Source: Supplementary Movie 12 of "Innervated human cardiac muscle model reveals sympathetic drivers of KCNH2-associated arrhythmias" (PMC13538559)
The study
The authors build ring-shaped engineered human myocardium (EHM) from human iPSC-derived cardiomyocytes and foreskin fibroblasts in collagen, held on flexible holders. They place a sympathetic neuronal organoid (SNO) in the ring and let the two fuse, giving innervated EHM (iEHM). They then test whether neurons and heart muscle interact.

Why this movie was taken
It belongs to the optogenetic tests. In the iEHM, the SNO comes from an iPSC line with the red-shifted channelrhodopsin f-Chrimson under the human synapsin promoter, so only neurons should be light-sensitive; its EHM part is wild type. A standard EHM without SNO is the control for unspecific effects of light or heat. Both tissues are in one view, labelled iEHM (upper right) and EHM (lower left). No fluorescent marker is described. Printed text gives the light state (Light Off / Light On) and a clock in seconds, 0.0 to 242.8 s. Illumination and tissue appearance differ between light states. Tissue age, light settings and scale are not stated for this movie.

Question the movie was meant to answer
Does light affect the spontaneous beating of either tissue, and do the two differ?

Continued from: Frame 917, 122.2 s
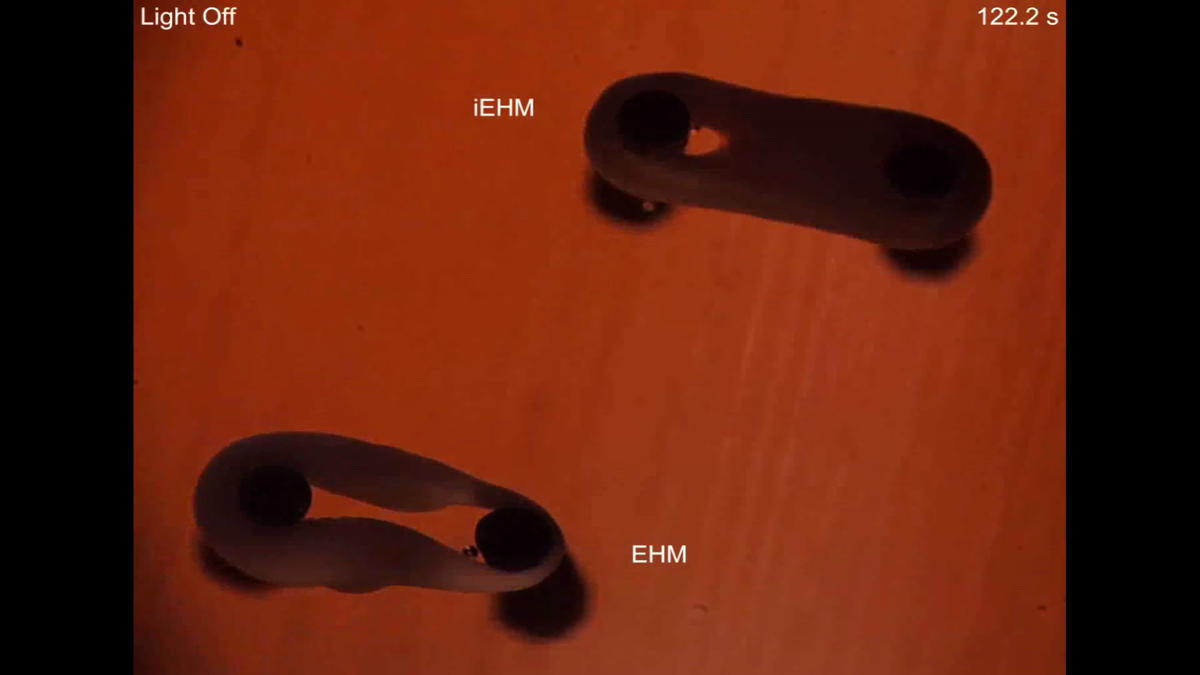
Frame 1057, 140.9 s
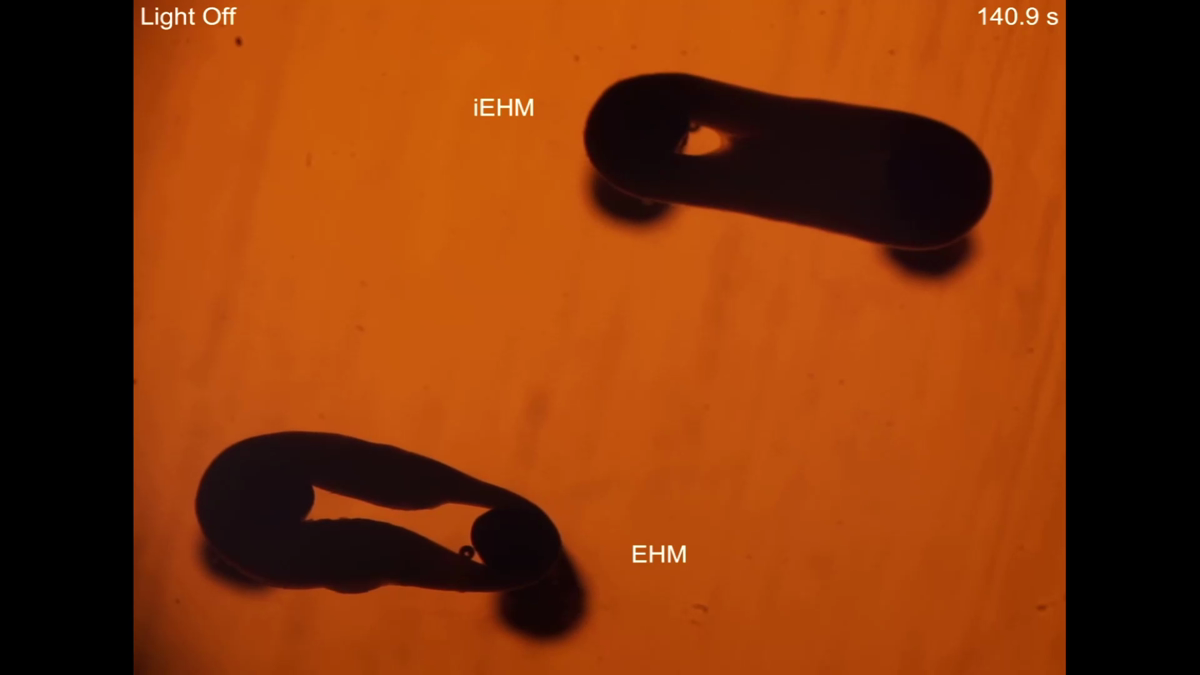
The iEHM muscle falls silent once its neurons are no longer lit, while the control EHM carries on. Having twitched every 3 to 4 s under light, the iEHM keeps its full length and open lumen gap throughout these 19 s; nearly 21 s have passed since its last beat at 120.1 s, against about 7.5 s between beats at baseline. Full resting length shows that it is relaxed, not held in contracture.

The EHM beats at 123.8 and 132.3 s, about 8 to 8.5 s apart, and by 140.9 s its ends and holders have begun to move inward again. Loss of light or heat therefore does not stop muscle pacemaking by itself.

Fading noradrenaline alone would return the iEHM to its former rate, so an actual pause needs something more. Overdrive suppression is one candidate: fast driving can leave a pacemaker slow to recover. The neurons could also have been supplying some drive at baseline and now be exhausted or inhibited, or have released a transmitter that slows the muscle. The movie does not report any of these directly.

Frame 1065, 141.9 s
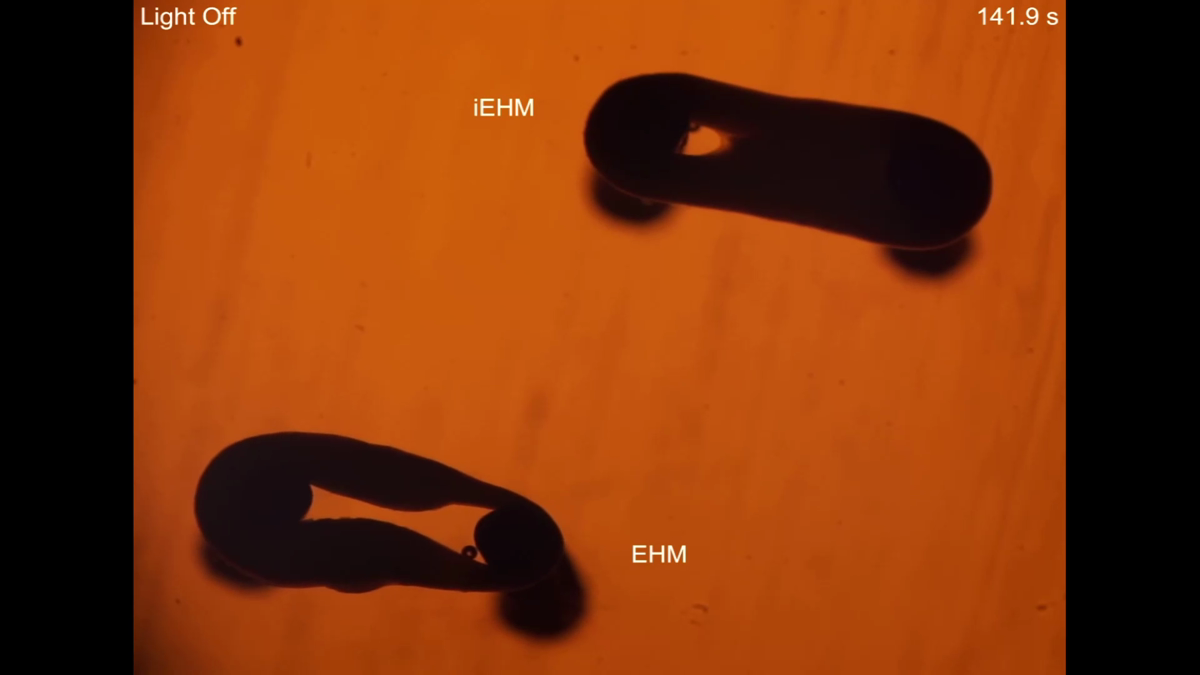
The control EHM completes one spontaneous twitch, which shows that it was still contracting, not relaxing, at 140.9 s. From about 2% shortening it reaches about 4 to 5% by 141.4 s, as the holders are pulled further inward and the muscle arms bulge slightly outward. By 141.9 s the ring is back at or close to resting length. Calcium probably rose and was pumped back into the stores in the coupled cardiomyocytes within roughly a second, while the bent holders helped stretch the relaxing muscle.

Size and duration resemble the EHM twitch seen before stimulation, so about a minute of light left no obvious lasting change in this muscle's contraction or relaxation. Any small change in peak force could still be missed at looks half a second apart. Its rhythm is slowing a little, with this beat about 9 s after the last.

The iEHM stays at full length with its lumen gap open throughout, so its pause now exceeds 21 s while the EHM beats beside it. The silence is therefore particular to the innervated tissue, not a failure shared by both.

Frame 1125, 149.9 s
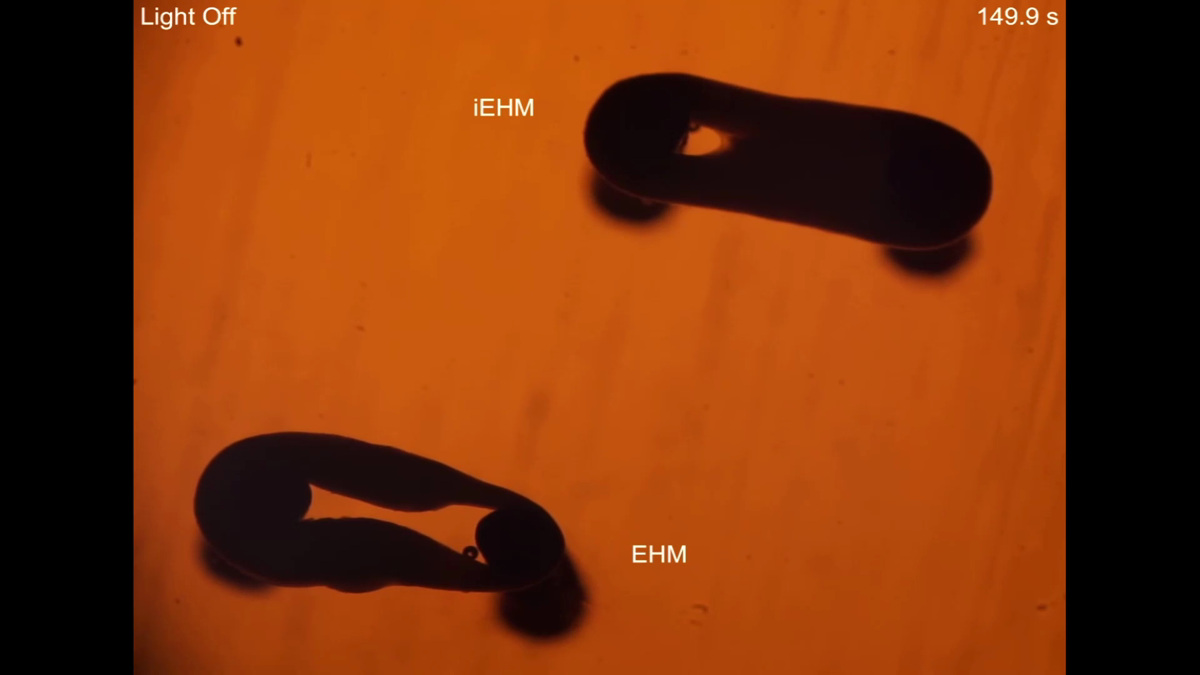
The iEHM pause continues: its muscle stays at full length with its lumen gap open, and by 149.9 s it has not beaten for almost 30 s, about four times its baseline interval. The lost light-driven pace has thus given way to near-silence, not simply to the original rhythm. Slow recovery of the muscle's own pacemaker, or loss of some background nerve drive, remain the likeliest reasons.

The control EHM is in the quiet phase between beats. It finishes its last twitch by 143.0 s, when its ends recoil the final fraction of a percent as the last crossbridges probably detach, and then keeps that length through 149.9 s. More than 8 s without a beat means its rhythm is slower than the 7 s seen under light. This muscle has no neurons, so its milder slowing must come from something else, such as a cooling bath or pacemaker drift, and the same influence could add a little to the iEHM pause. It is far too small to explain all of it.

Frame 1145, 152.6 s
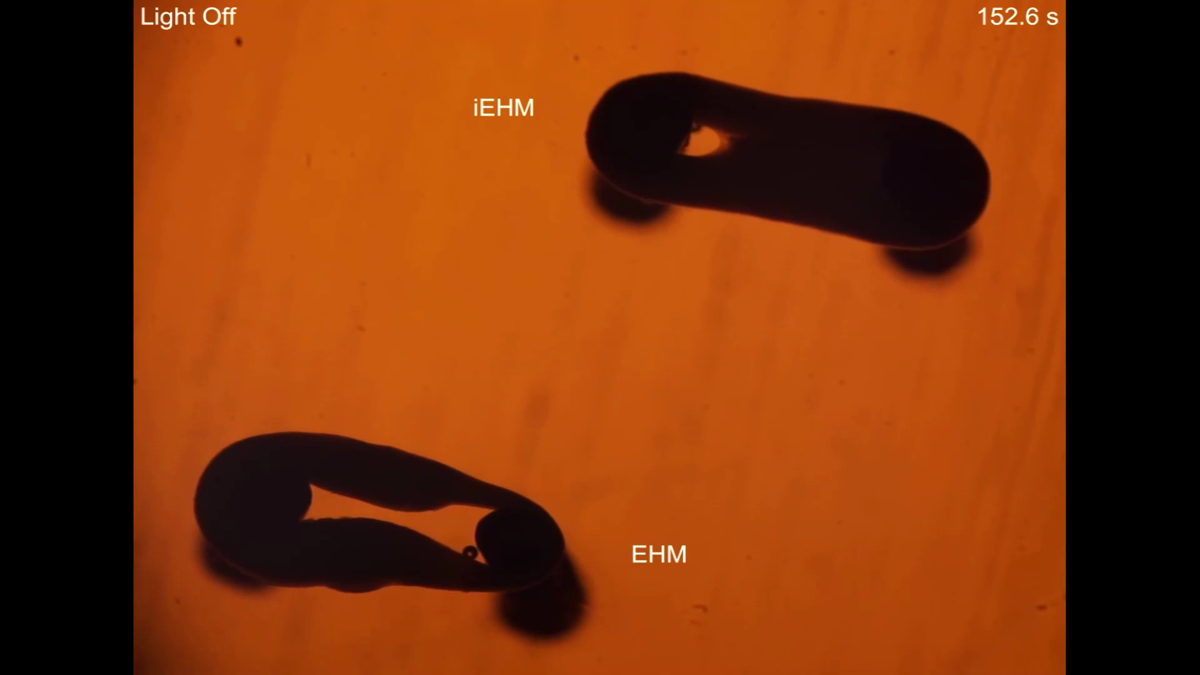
The iEHM muscle at last beats again, ending a pause of about 32 s that began as its neurons lost their light. It shortens by about 4 to 5% at 152.1 s, narrowing its lumen gap, and has all but about 1% recovered by 152.6 s as calcium reuptake lets the last crossbridges detach. Its size resembles earlier beats, so during the pause the muscle had not lost its ability to contract; pacing, not contractile machinery, was what failed.

The control EHM goes first: it is shortened by about 4% at 150.5 s with its holders pulled inward, still by about 2% at 151.0 s, and is long again by 151.6 s. The lag of about 1.6 s may be chance, though one tissue nudging the other through the shared bath is not excluded.

The two EHM beats at 141.4 and 150.5 s lie about 9.1 s apart, so the muscle without neurons has slowed modestly. The much longer iEHM pause therefore needs a cause of its own.

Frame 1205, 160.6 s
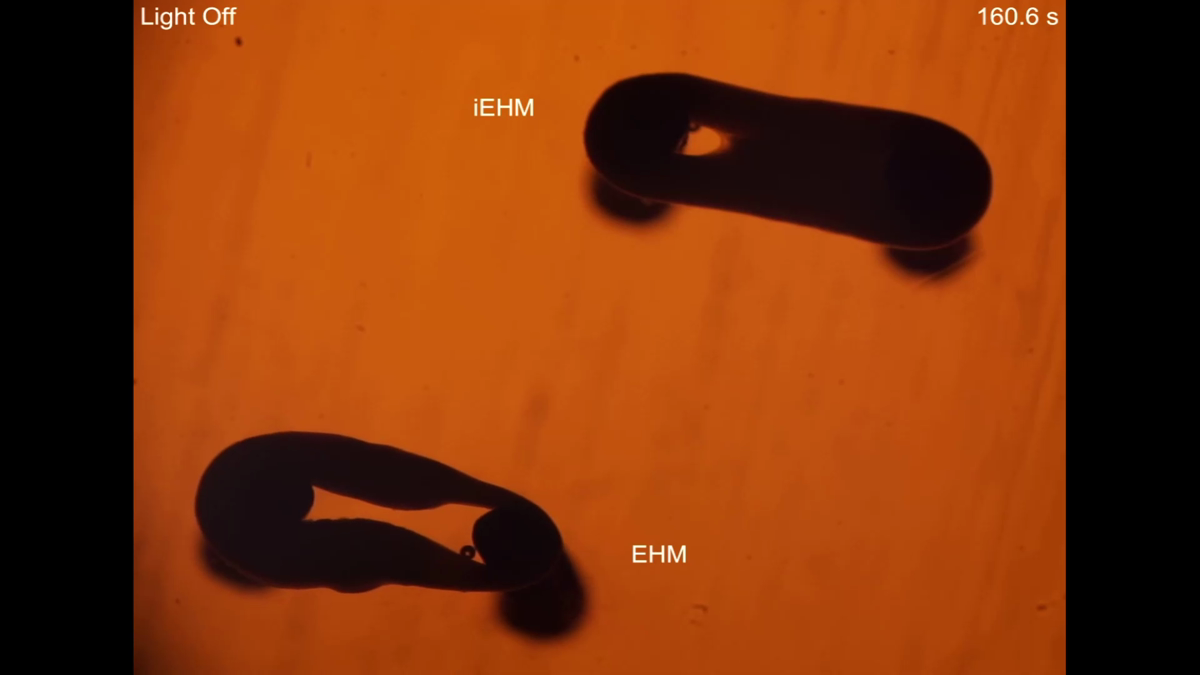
The iEHM finishes relaxing and returns to a long rest, while the control EHM fires another spontaneous twitch. The iEHM regains its last 1% of length by 153.7 s, as its remaining crossbridges probably detach, and then stays long with its lumen gap open through 160.6 s. Its single beat after the pause has therefore not restarted the light-driven pace of one beat every 3 to 4 s, and it has now also exceeded its typical baseline interval of 7.5 s.

The EHM keeps full length through 159.0 s, peaks near 160.1 s at about 4% shortening, and has only about 1% left at 160.6 s as the muscle relaxes. That beat comes about 9.6 s after the one at 150.5 s, so EHM intervals keep lengthening: about 8, 8.5, 9, 9 and 9.6 s since the light went off. Without neurons, cooling of the bath or simple pacemaker drift is a possible cause, which would also affect the iEHM.

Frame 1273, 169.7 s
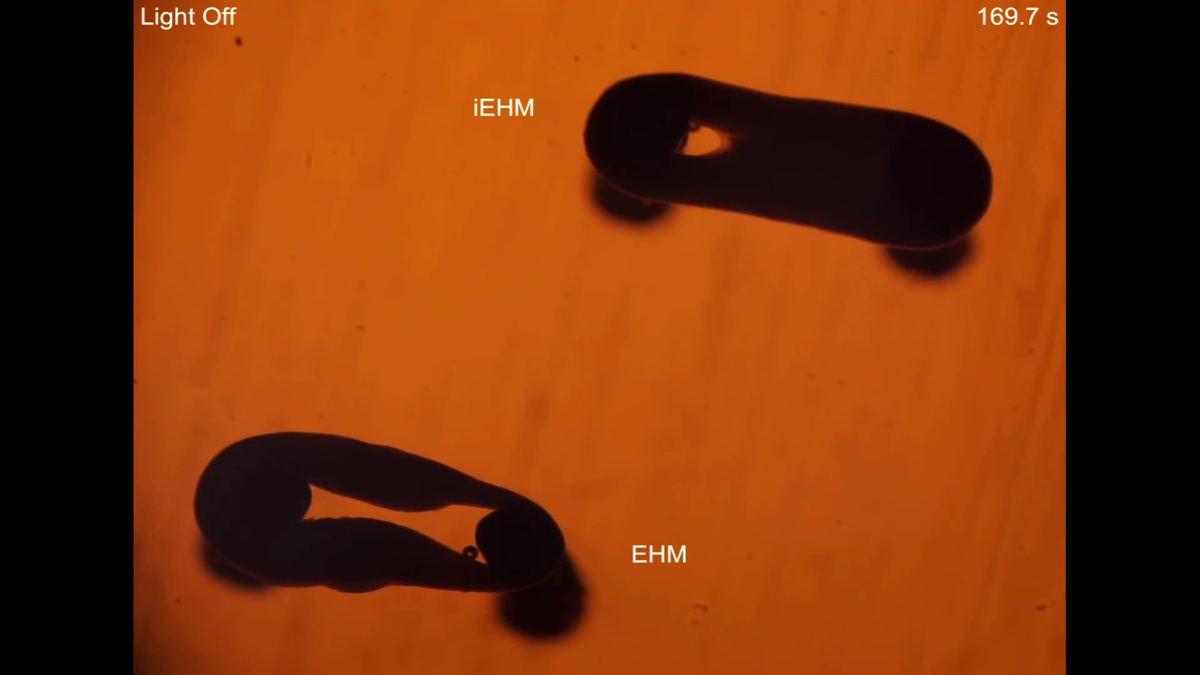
The iEHM muscle stays relaxed throughout, so a second long pause follows its single beat at 152.1 s. It keeps its full length and open lumen gap, and by 169.7 s more than 17 s have passed, over twice its baseline interval. Recovery from stimulation is thus slow and incomplete: the muscle can beat, but its pacing remains depressed nearly 50 s after the neurons' light ended. Lingering suppression of the muscle pacemaker, or neurons that have not resumed any background drive, would both fit.

The control EHM ends its twitch and enters its usual pause. By 162.2 s it has regained its last 1% of length, so calcium reuptake and holder recoil completed that beat, and it is then long through 169.7 s. At its recent spacing of 9 to 10 s its next beat is due about now. Two tissues in the same bath therefore recover differently, which argues against temperature alone as the cause of the iEHM slowing, although it may contribute.

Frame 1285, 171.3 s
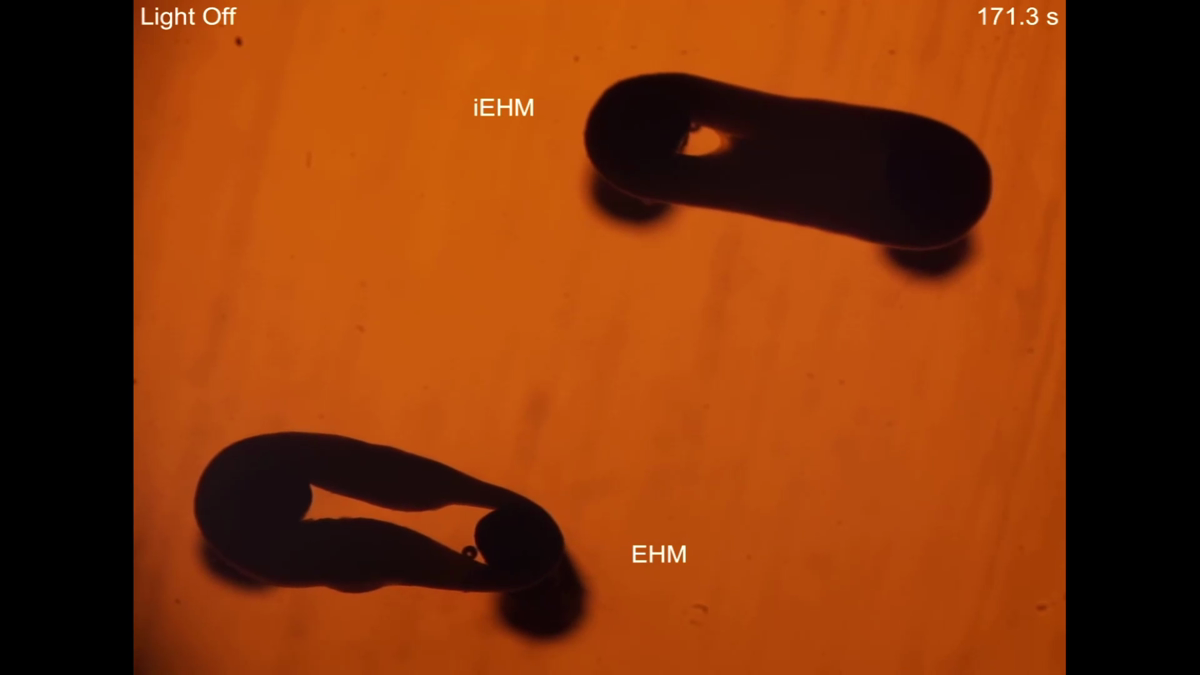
Both muscles now twitch at almost the same time. At 170.2 and 170.8 s each is shortened by about 3%, with its holders drawn inward and its lumen opening narrowed; by 171.3 s both are back at or near resting length. The peak probably fell between those two looks, near 170.5 s, so the full depth was not caught. Calcium release and reuptake remain quick in both, about 50 s after stimulation ended.

For the iEHM this is only the second beat since the light went off, about 18 s after the first. The pause has shortened from 32 to 18 s, so its pacing is recovering slowly, probably as suppression wears off.

EHM beats near 141.4, 150.5, 160.1 and now 170.5 s give a rhythm of roughly 9 to 10 s. The overlap is not lasting synchrony, since EHM beats at 132.3, 141.4 and 160.1 s had no iEHM partner. Yet both iEHM beats since the pause came within 1.6 s of an EHM beat; this is probably chance, but a twitch disturbing the bath and tipping a nearly ready neighbour over threshold is possible.

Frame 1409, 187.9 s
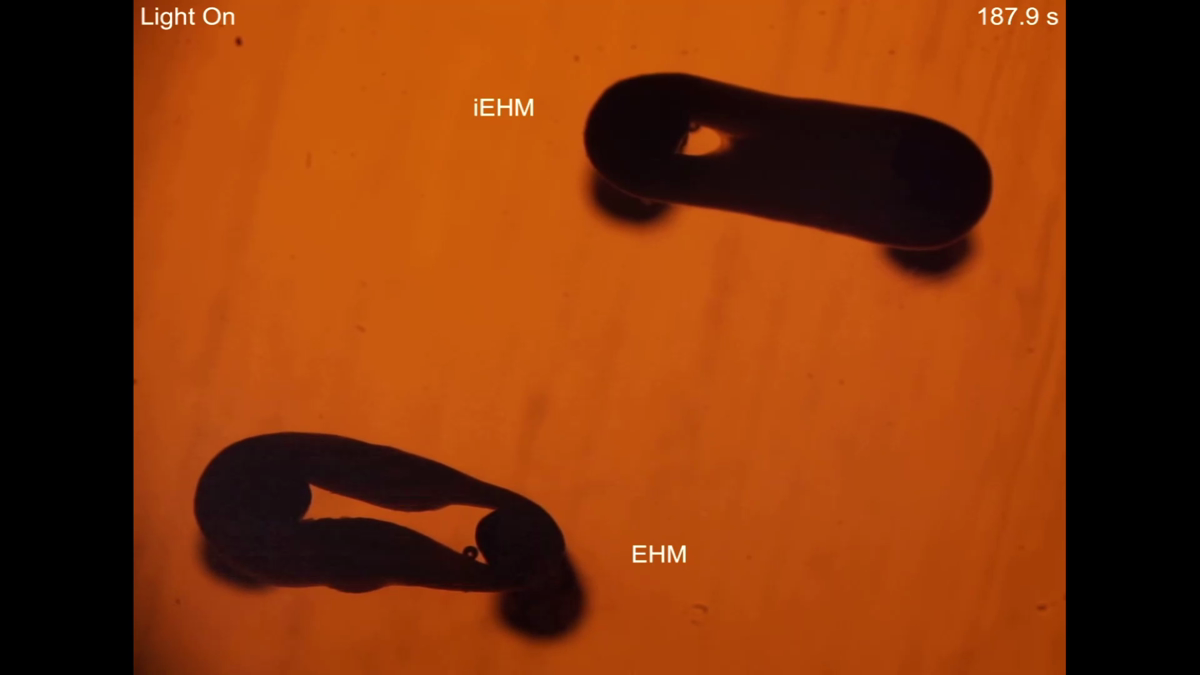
Each muscle fires one more spontaneous twitch before the second light period. The EHM peaks at 181.4 s, and about a second later, at 182.5 s, the iEHM shortens by about 4 to 5% with its holders drawn inward and its lumen gap narrowed. Calcium reuptake and holder recoil restore full length in both within about a second. This beat of the iEHM follows its last by about 12 s and that of the EHM by about 11 s.

The iEHM intervals of 32, 18 and now 12 s show its pacing recovering stepwise after stimulation, while the EHM has drifted slower, from about 8 to 11 s. The two tissues thus approach similar slow rates again. In the 67 s without light the iEHM made only three beats and the EHM seven.

By 187.9 s the label reads Light On, but both tissues are still mostly silhouettes with only a hint of surface texture. As in the first trial, the neurons' strong illumination is probably just beginning, so both muscles being relaxed says nothing yet about f-Chrimson drive.

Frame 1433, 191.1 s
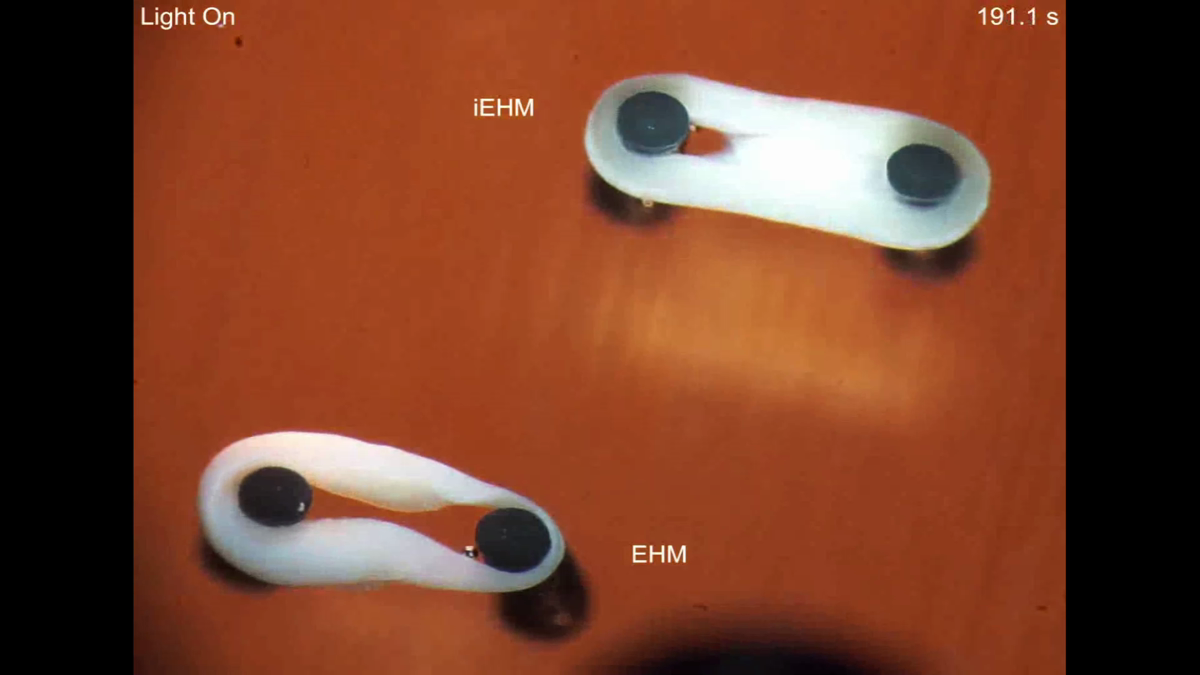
The iEHM muscle fires a full twitch just as its neurons receive strong light again, while the control EHM does not. The front light appears faintly at 188.4 s and is bright by 188.9 s, with both rings at resting length. By 189.5 s the iEHM has shortened by about 4%, its holders drawn inward and lumen gap narrowed. Only about 1% remains at 190.0 s, and it is fully long by 190.5 s, so calcium release and reuptake look as quick as before. The EHM shows no clear twitch under the same light, which argues against a general heat or light trigger.

The first light onset was also followed by an iEHM beat about half a second after the bright light arrived. This beat comes about 7 s after the last, much sooner than the preceding 32, 18 and 12 s. A fast neural trigger is therefore plausible, although two onsets cannot exclude chance. f-Chrimson neurons could fire within this time; a full cAMP-driven rate change usually takes seconds, so rapid local transmitter action at close contacts between axons and muscle is a guess worth testing. Repeated closer beats in the iEHM alone would be stronger evidence.

